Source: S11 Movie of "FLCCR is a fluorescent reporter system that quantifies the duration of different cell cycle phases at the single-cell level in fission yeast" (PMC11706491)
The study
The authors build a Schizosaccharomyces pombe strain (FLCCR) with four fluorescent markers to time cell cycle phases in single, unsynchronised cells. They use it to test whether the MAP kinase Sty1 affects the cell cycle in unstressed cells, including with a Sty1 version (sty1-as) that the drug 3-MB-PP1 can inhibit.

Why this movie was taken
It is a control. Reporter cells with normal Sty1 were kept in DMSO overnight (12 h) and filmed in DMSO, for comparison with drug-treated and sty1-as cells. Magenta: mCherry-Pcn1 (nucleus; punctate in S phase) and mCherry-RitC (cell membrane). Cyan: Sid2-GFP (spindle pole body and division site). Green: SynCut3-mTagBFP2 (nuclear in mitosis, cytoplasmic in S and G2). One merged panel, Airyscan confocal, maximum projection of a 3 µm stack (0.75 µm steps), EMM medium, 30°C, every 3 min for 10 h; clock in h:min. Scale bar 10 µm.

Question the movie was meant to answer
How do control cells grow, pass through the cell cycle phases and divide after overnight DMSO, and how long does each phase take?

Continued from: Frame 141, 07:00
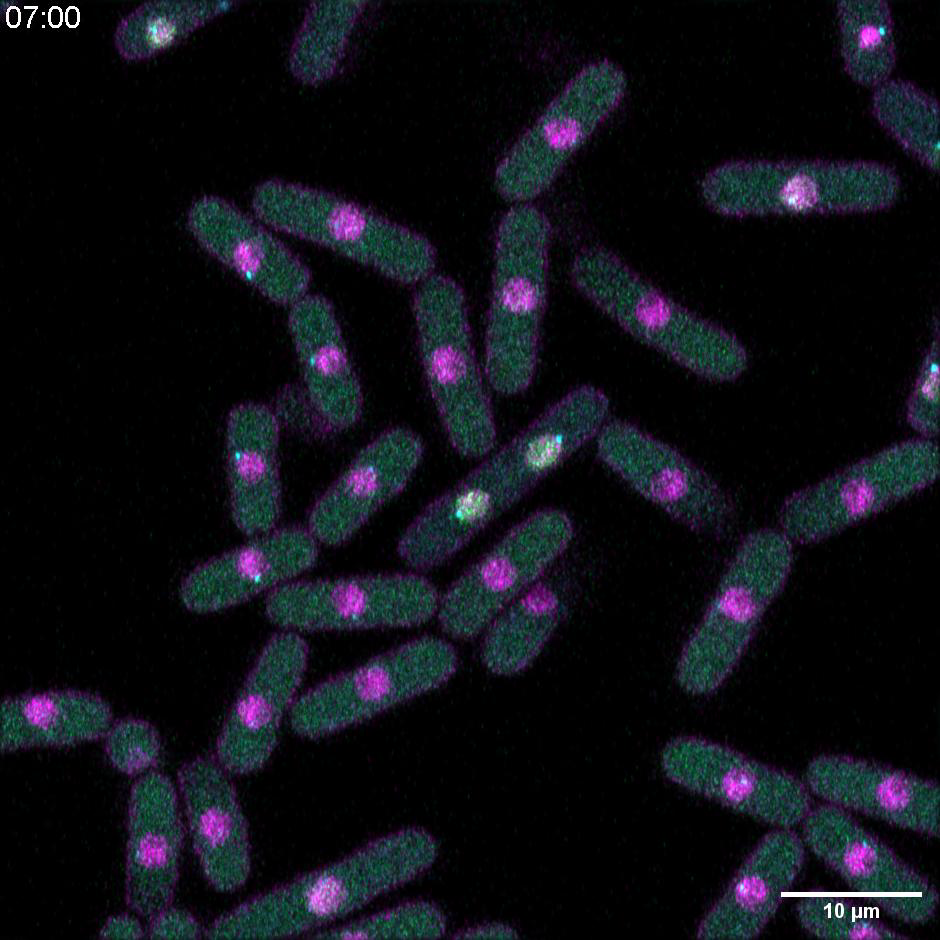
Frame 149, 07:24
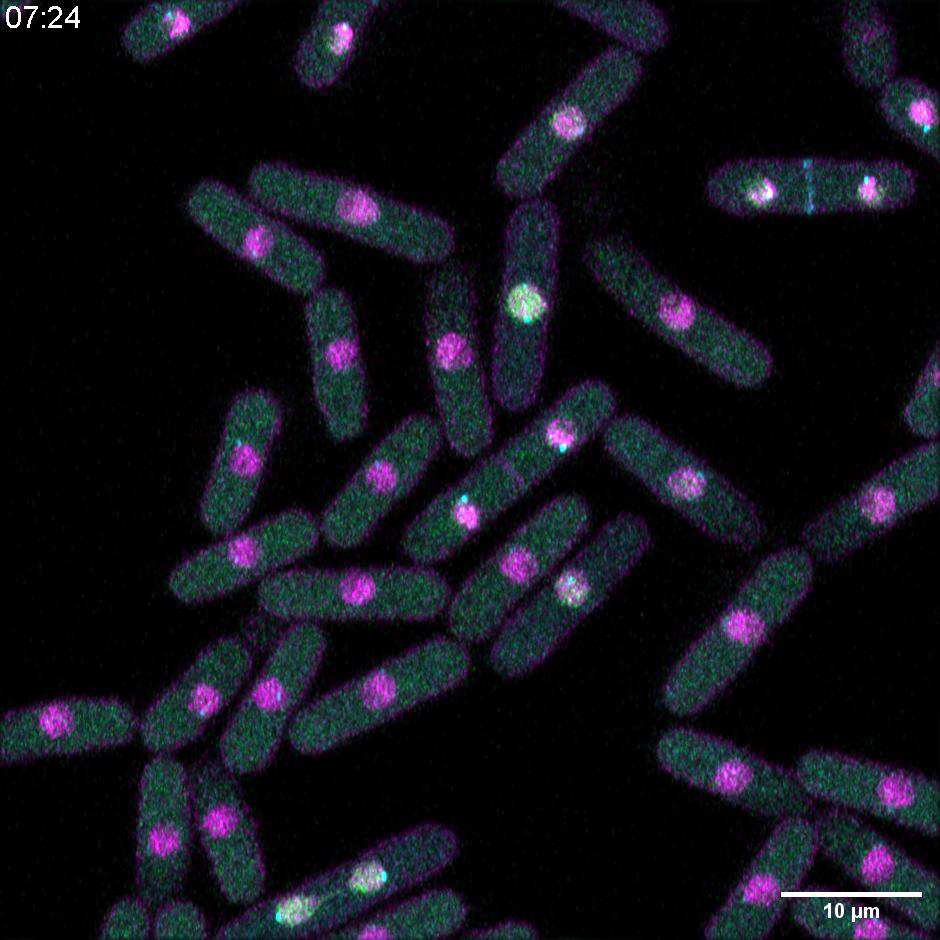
The late-entering central cell exits mitosis on schedule: Sid2 crosses mid-cell by 07:09, and membrane replaces it by 07:21–07:24, about 40 min after entry. As Sid2 reaches the middle, the Sid2-marked poles leave the outer ends of the nuclei for their sides, so the nuclei have probably turned once the spindle came apart. Residual SynCut3 lies opposite the displaced pole, as the nucleolar reading predicts.

The horizontal upper-right cell passes from starting SynCut3 import to anaphase by 07:12 and has Sid2 at mid-cell by 07:21. The large lower-left cell began similarly but fills its nucleus more slowly, reaching anaphase only at 07:21, so Cdk1 activation varies in speed too. At 07:24 a thin bridge joins its nuclei, supporting closed mitosis.

Next to enter are the vertical upper-central cell (about 15 µm), its nucleus full by 07:21, and a formerly tilted cell, now flat at about 15 µm. In the young upper-left daughters, Sid2 fades from the poles as they lengthen into probable G2.

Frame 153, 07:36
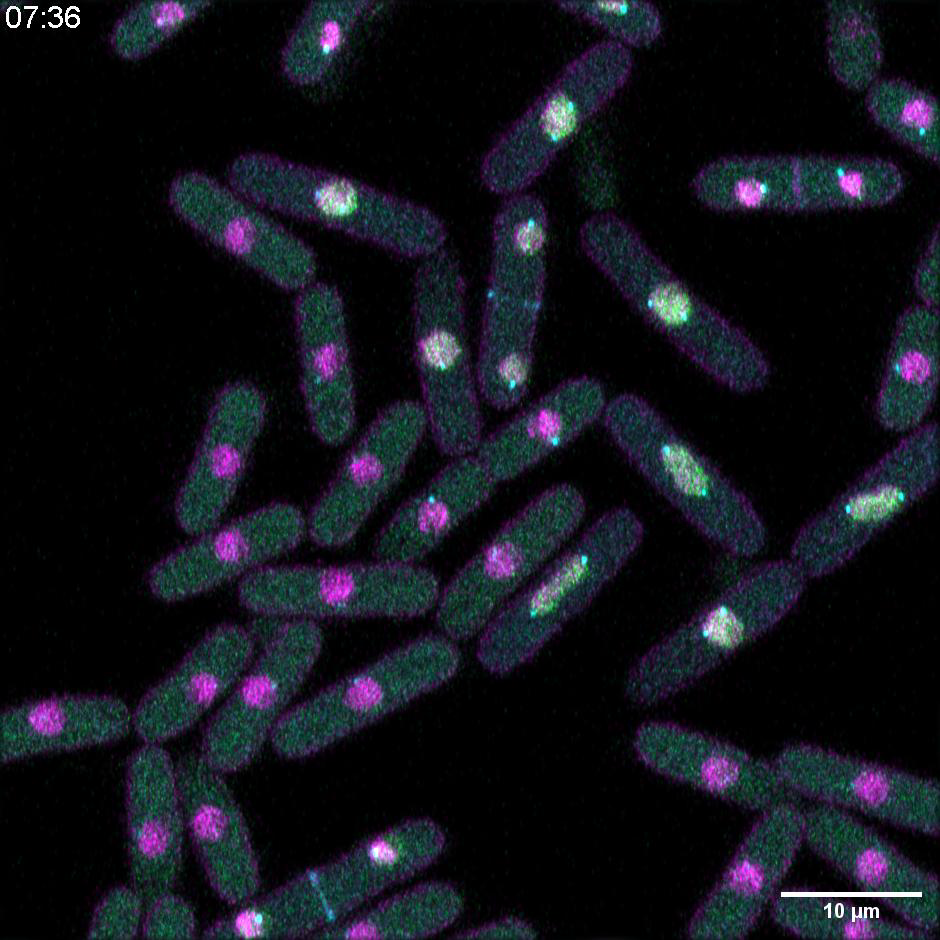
A large share of the group now switches Cdk1 on almost together. Five cells with cytoplasmic SynCut3 at 07:24 have it concentrated in the nucleus by 07:36, joining others already entering. They start one after another, the right-edge cell at about 07:27 and the central vertical cell only at 07:33, and each import takes just a few minutes. No synchronising treatment was given, so they probably share a similar birth time from the last wave of divisions, roughly 2 h earlier.

The vertical upper-central cell shows how fast anaphase is. Its nucleus stretches at 07:27, and the nuclei are about 5 µm apart at 07:30 and over 8 µm at 07:33, so the spindle lengthens by about 1 µm per minute. Sid2 then forms a line with bright ends at mid-cell, as expected of a ring seen from the side.

Sid2 leaves the horizontal cell's septum after about 12–15 min. The late-entering central cell bends at its septum at 07:33 and its daughters part by 07:36, again about 50 min after entry.

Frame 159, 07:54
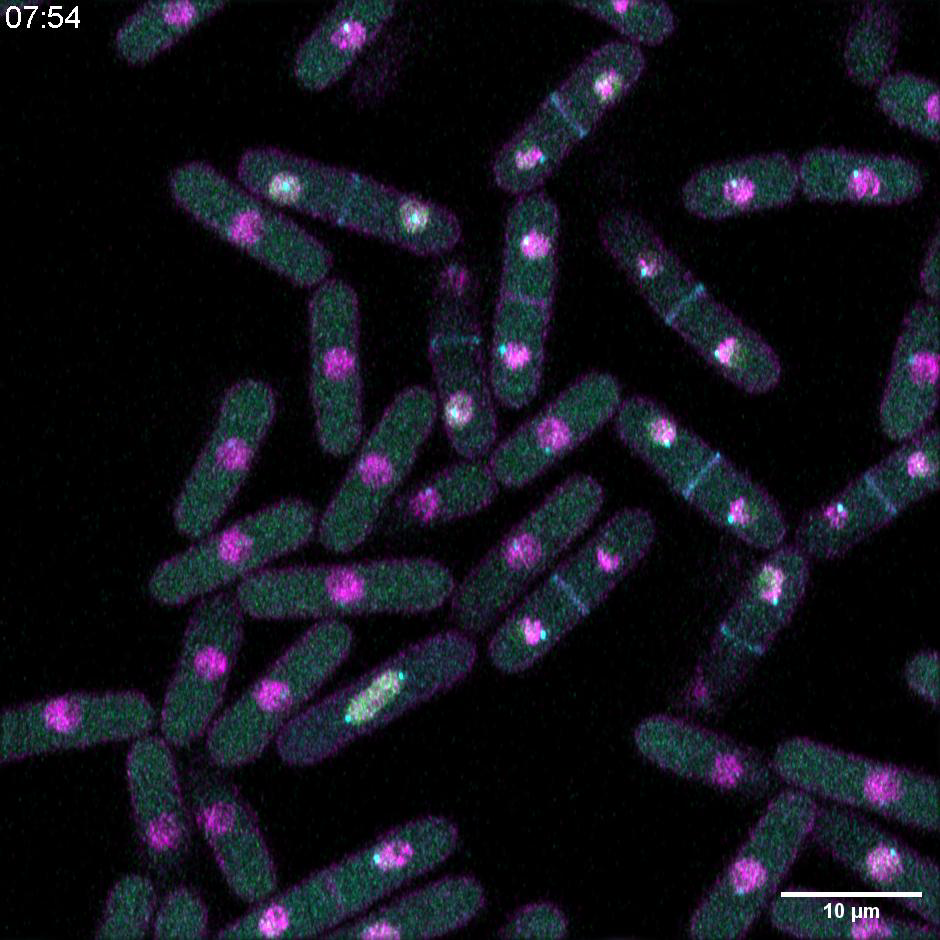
The near-synchronous group passes through anaphase into septation, and the order is the same in every cell, as expected if falling Cdk1 activity licenses the septation network. The upper-right diagonal cell stretches its nucleus at 07:39, has two nuclei by 07:42 and Sid2 at mid-cell by 07:48. The horizontal upper-left and vertical central cells do the same about 6 min later, so stretching to mid-cell Sid2 takes roughly 6–9 min. Sid2 then goes from two edge spots to a line that stays about as wide as the cell, so it does not visibly shrink with a closing ring; it may be loading around the ring or spreading over the growing septum.

In the lower central divider, bright, compact Pcn1 appears by 07:48, about 6 min after Sid2 reaches the middle, consistent with S phase starting before septation ends.

One more cell, lower left of centre, switches Cdk1 on abruptly: SynCut3 is cytoplasmic at 07:42, nuclear at 07:45, and the nucleus is stretching by 07:54. The horizontal upper-right cell's daughters part by about 07:48, again some 50 min after entry.

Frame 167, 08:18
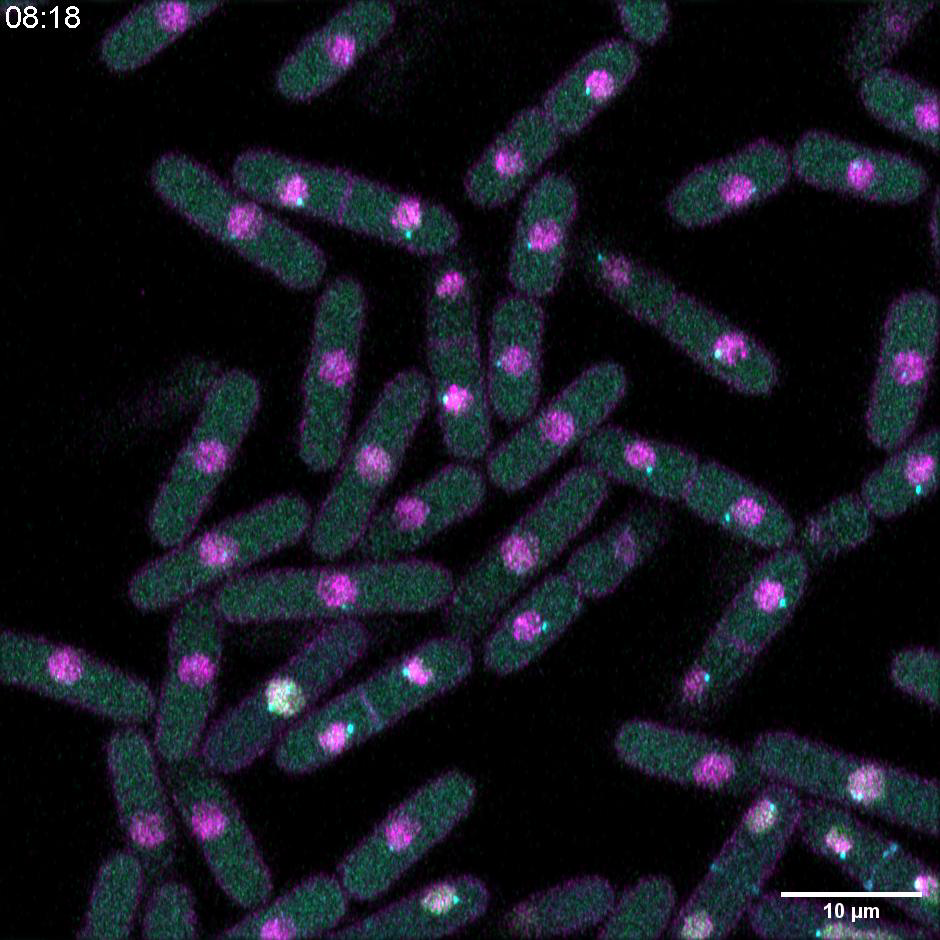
The near-synchronous group finishes cytokinesis while Cdk1 stays low. In the right-hand diagonal cells, Sid2 leaves the division plane and membrane alone remains by about 08:03, around 12–15 min after Sid2 arrived. The last nuclear SynCut3 clears at about the same time. Pcn1 stays clumped, in one nucleus as a broken ring at 08:18, so replication probably continues after septum formation. By 08:18 several pairs are notched, bent at the septum or apart, about 50 min after entry. The vertical upper-central daughters part earlier, by 08:06, and their Pcn1 is already more even, suggesting S phase is ending.

The cell lower left of centre, in anaphase at 07:54, has Sid2 at mid-cell by 08:03 and is septating by 08:18. Its parallel neighbour starts SynCut3 import only around 08:09 and completes it by 08:18, so the burst was partial. At lower right, two cells pass from entry to late mitosis with mid-cell Sid2, while another begins import.

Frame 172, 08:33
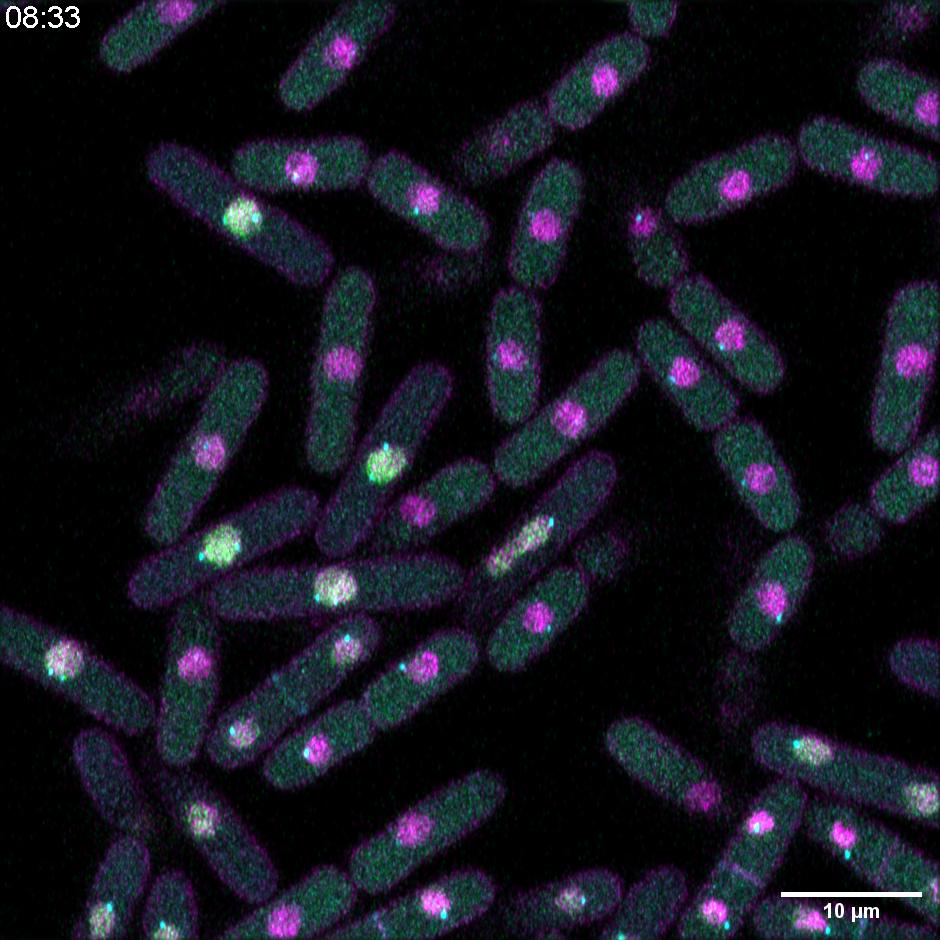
A second burst of mitotic entry begins while the earlier group finishes dividing. SynCut3 is concentrated by 08:24 in the central diagonal cell that reaches anaphase at 08:33. By 08:27 it is in the central cell beside it and its left neighbour, by 08:30 in the upper-left diagonal cell, and by 08:33 in the long horizontal and left-edge cells. Most are about 15 µm long, but two neighbours of the same length still keep it cytoplasmic, and the horizontal cell enters among the last at about 17 µm. Length alone therefore does not set the moment, which fits other work in which growth raises the probability of dividing rather than tripping a fixed threshold (PMC6488275).

Progress after entry stays uniform. The cell lower left of centre that filled its nucleus at 08:18 stretches it at 08:24 and has Sid2 at mid-cell by 08:33. At lower right, nuclei move from about 4 to nearly 9 µm apart between 08:30 and 08:33, about 1.5 µm per minute.

The earlier pairs separate, and their Pcn1 evens out while Sid2 remains at the poles, suggesting S phase is ending.

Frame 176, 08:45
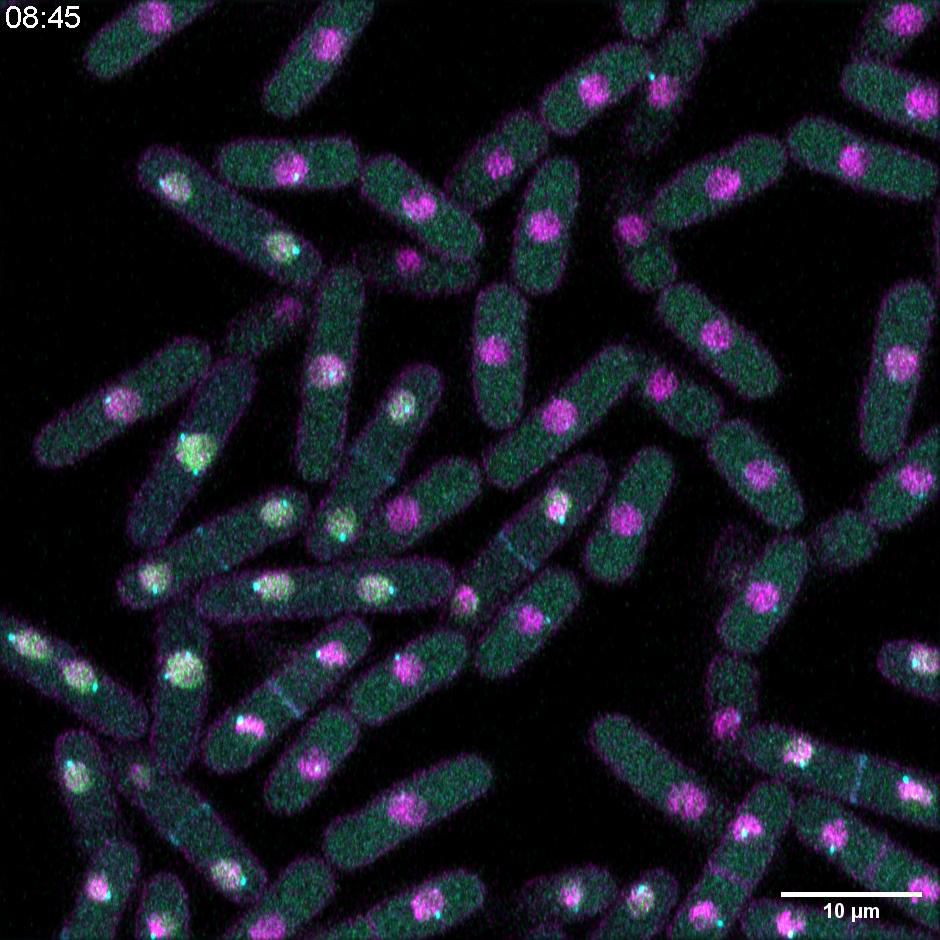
The second burst moves through anaphase in order of entry, while more cells switch Cdk1 on behind it. The central cell and its left neighbour, with SynCut3 nuclear by 08:27, stretch their nuclei at 08:36, have two by 08:39 and show faint mid-cell Sid2 by 08:45. The long horizontal cell, nuclear by 08:33, is a dumbbell at 08:42 and has two nuclei at 08:45. Both take about 12 min, so late, large entry again leaves mitotic pace unchanged. Two cells that were waiting, the one above this pair and the short vertical cell below, fill their nuclei by 08:45, each over about 6 min.

In the septating cell below the horizontal one, Pcn1 turns compact and bright from 08:36–08:39 as SynCut3 leaves, ending as a crescent in one nucleus, suggesting S phase onset. Its Sid2 goes from edge spots to a full-width line within 3 min and stays that wide, too fast and too constant for Sid2 simply to mark the edge of a closing ring.

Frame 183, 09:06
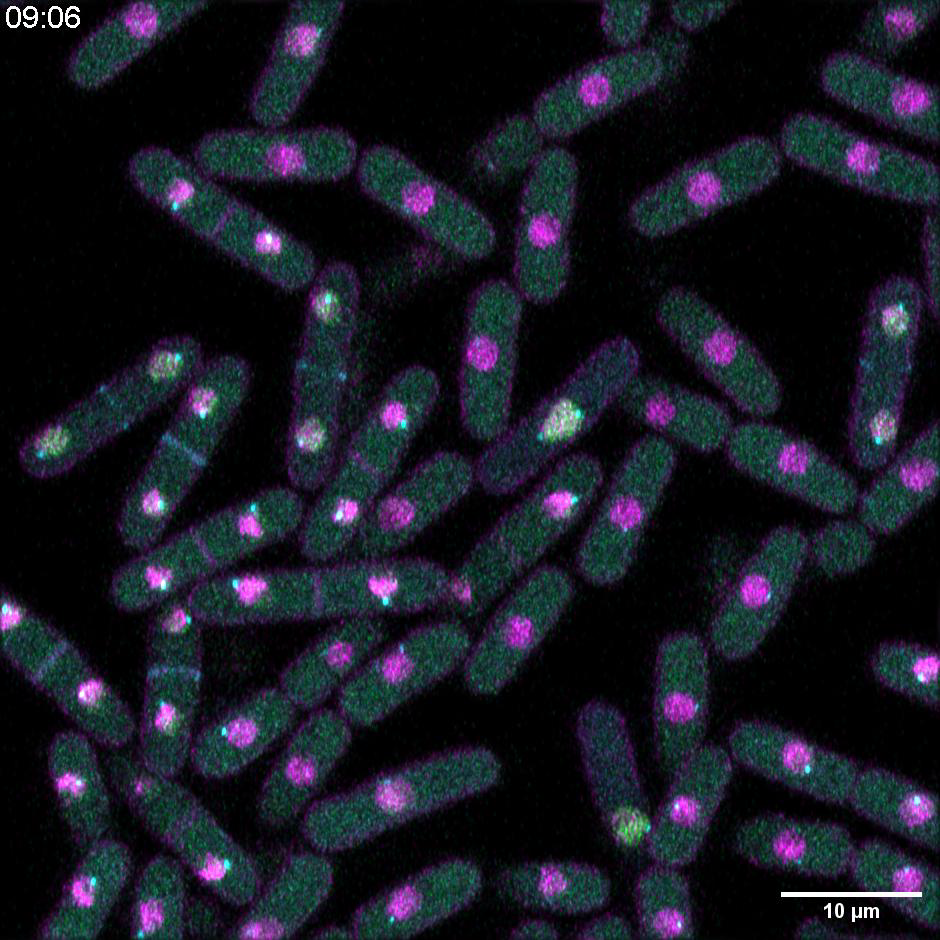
The second burst leaves mitosis as a trailing group of cells enters it. The long horizontal cell has Sid2 at mid-cell by 08:51 and membrane alone by 09:06, about 33 min after entry, so its large size again costs no time. Its Pcn1 is now bright and indented by residual SynCut3, suggesting replication is starting beside the nucleolus.

Among the newer entrants, the left-hand diagonal and right-edge vertical cells have SynCut3 in the nucleus by 08:51–08:54. Both have stretched nuclei at 09:00, two nuclei by 09:03 and faint mid-cell Sid2 at 09:06. The right-edge cell is only about 13 µm, so some smaller cells do not wait. The central diagonal cell fills its nucleus by 09:00 and starts elongating it at 09:06. It is a daughter of the late-entering 17 µm cell and parted at 07:36, so it re-enters after only about 1 h 25 min; born long, it needed less growth, which suggests size compensation.

At lower right, a nucleus near one cell end fills with SynCut3 by 09:03 as the cytoplasm empties. This cell is probably tilted, its other part outside the stack. The pair septating at 08:45 has parted, and its Pcn1 is becoming more even.

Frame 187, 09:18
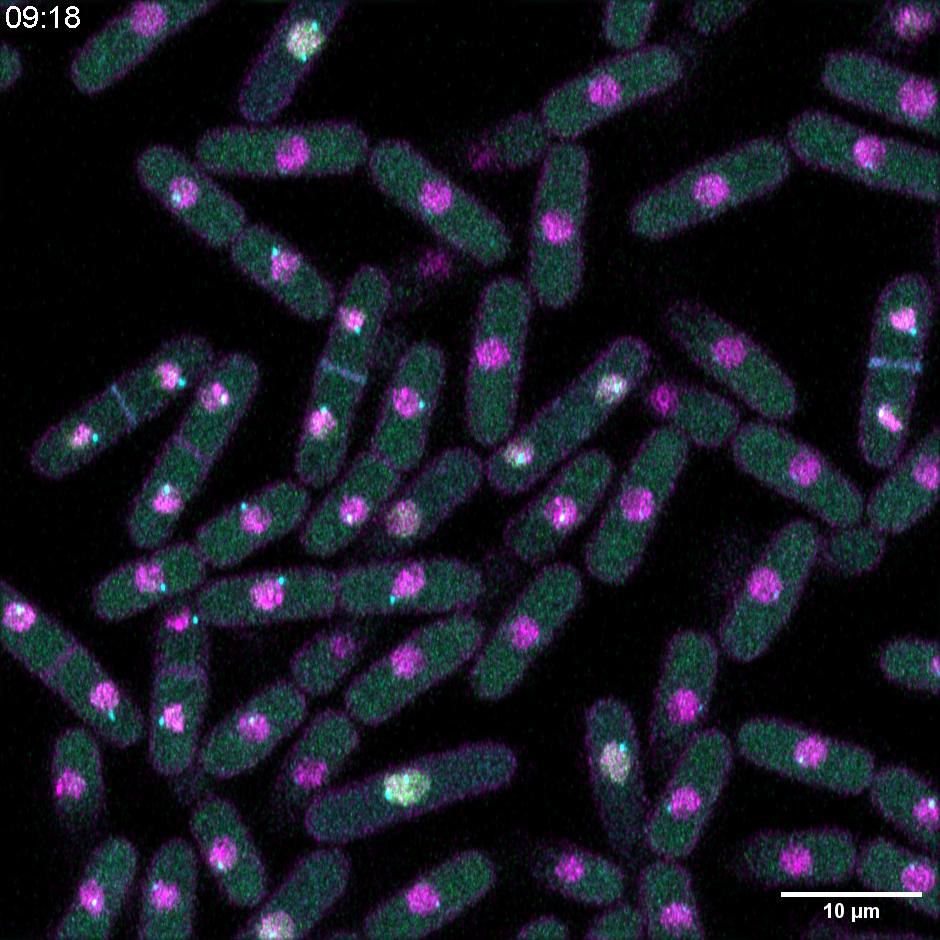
The second burst completes cytokinesis as a few more cells switch Cdk1 on. The upper-left diagonal and long horizontal cells, which entered around 08:30, have parted or pinched at the septum by 09:18, about 45–50 min later. Pcn1 is still patchy in the diagonal daughters, so S phase probably runs on beyond separation there.

In the vertical left-central cell, Sid2 goes from two edge spots to a full-width line by 09:12 and stays that wide. Nuclear SynCut3 drops over the same minutes as Pcn1 brightens and becomes indented, linking Cdk1 loss with probable replication onset. The central diagonal cell elongates its nucleus at 09:09, has two by 09:12 and holds them about 8 µm apart at 09:18, without clear mid-cell Sid2. Its sister, the small cell beside it, starts importing SynCut3 at 09:15–09:18, about 1 h 40 min after they parted, so both daughters of the late, large mother have short cycles.

The lower cell, about 15 µm, fills its nucleus over roughly 9 min; the upper-edge cell follows by 09:15. The tilted lower-right cell regains cytoplasmic SynCut3 around one visible nucleus, so it is probably in anaphase, its sister nucleus outside the stack.

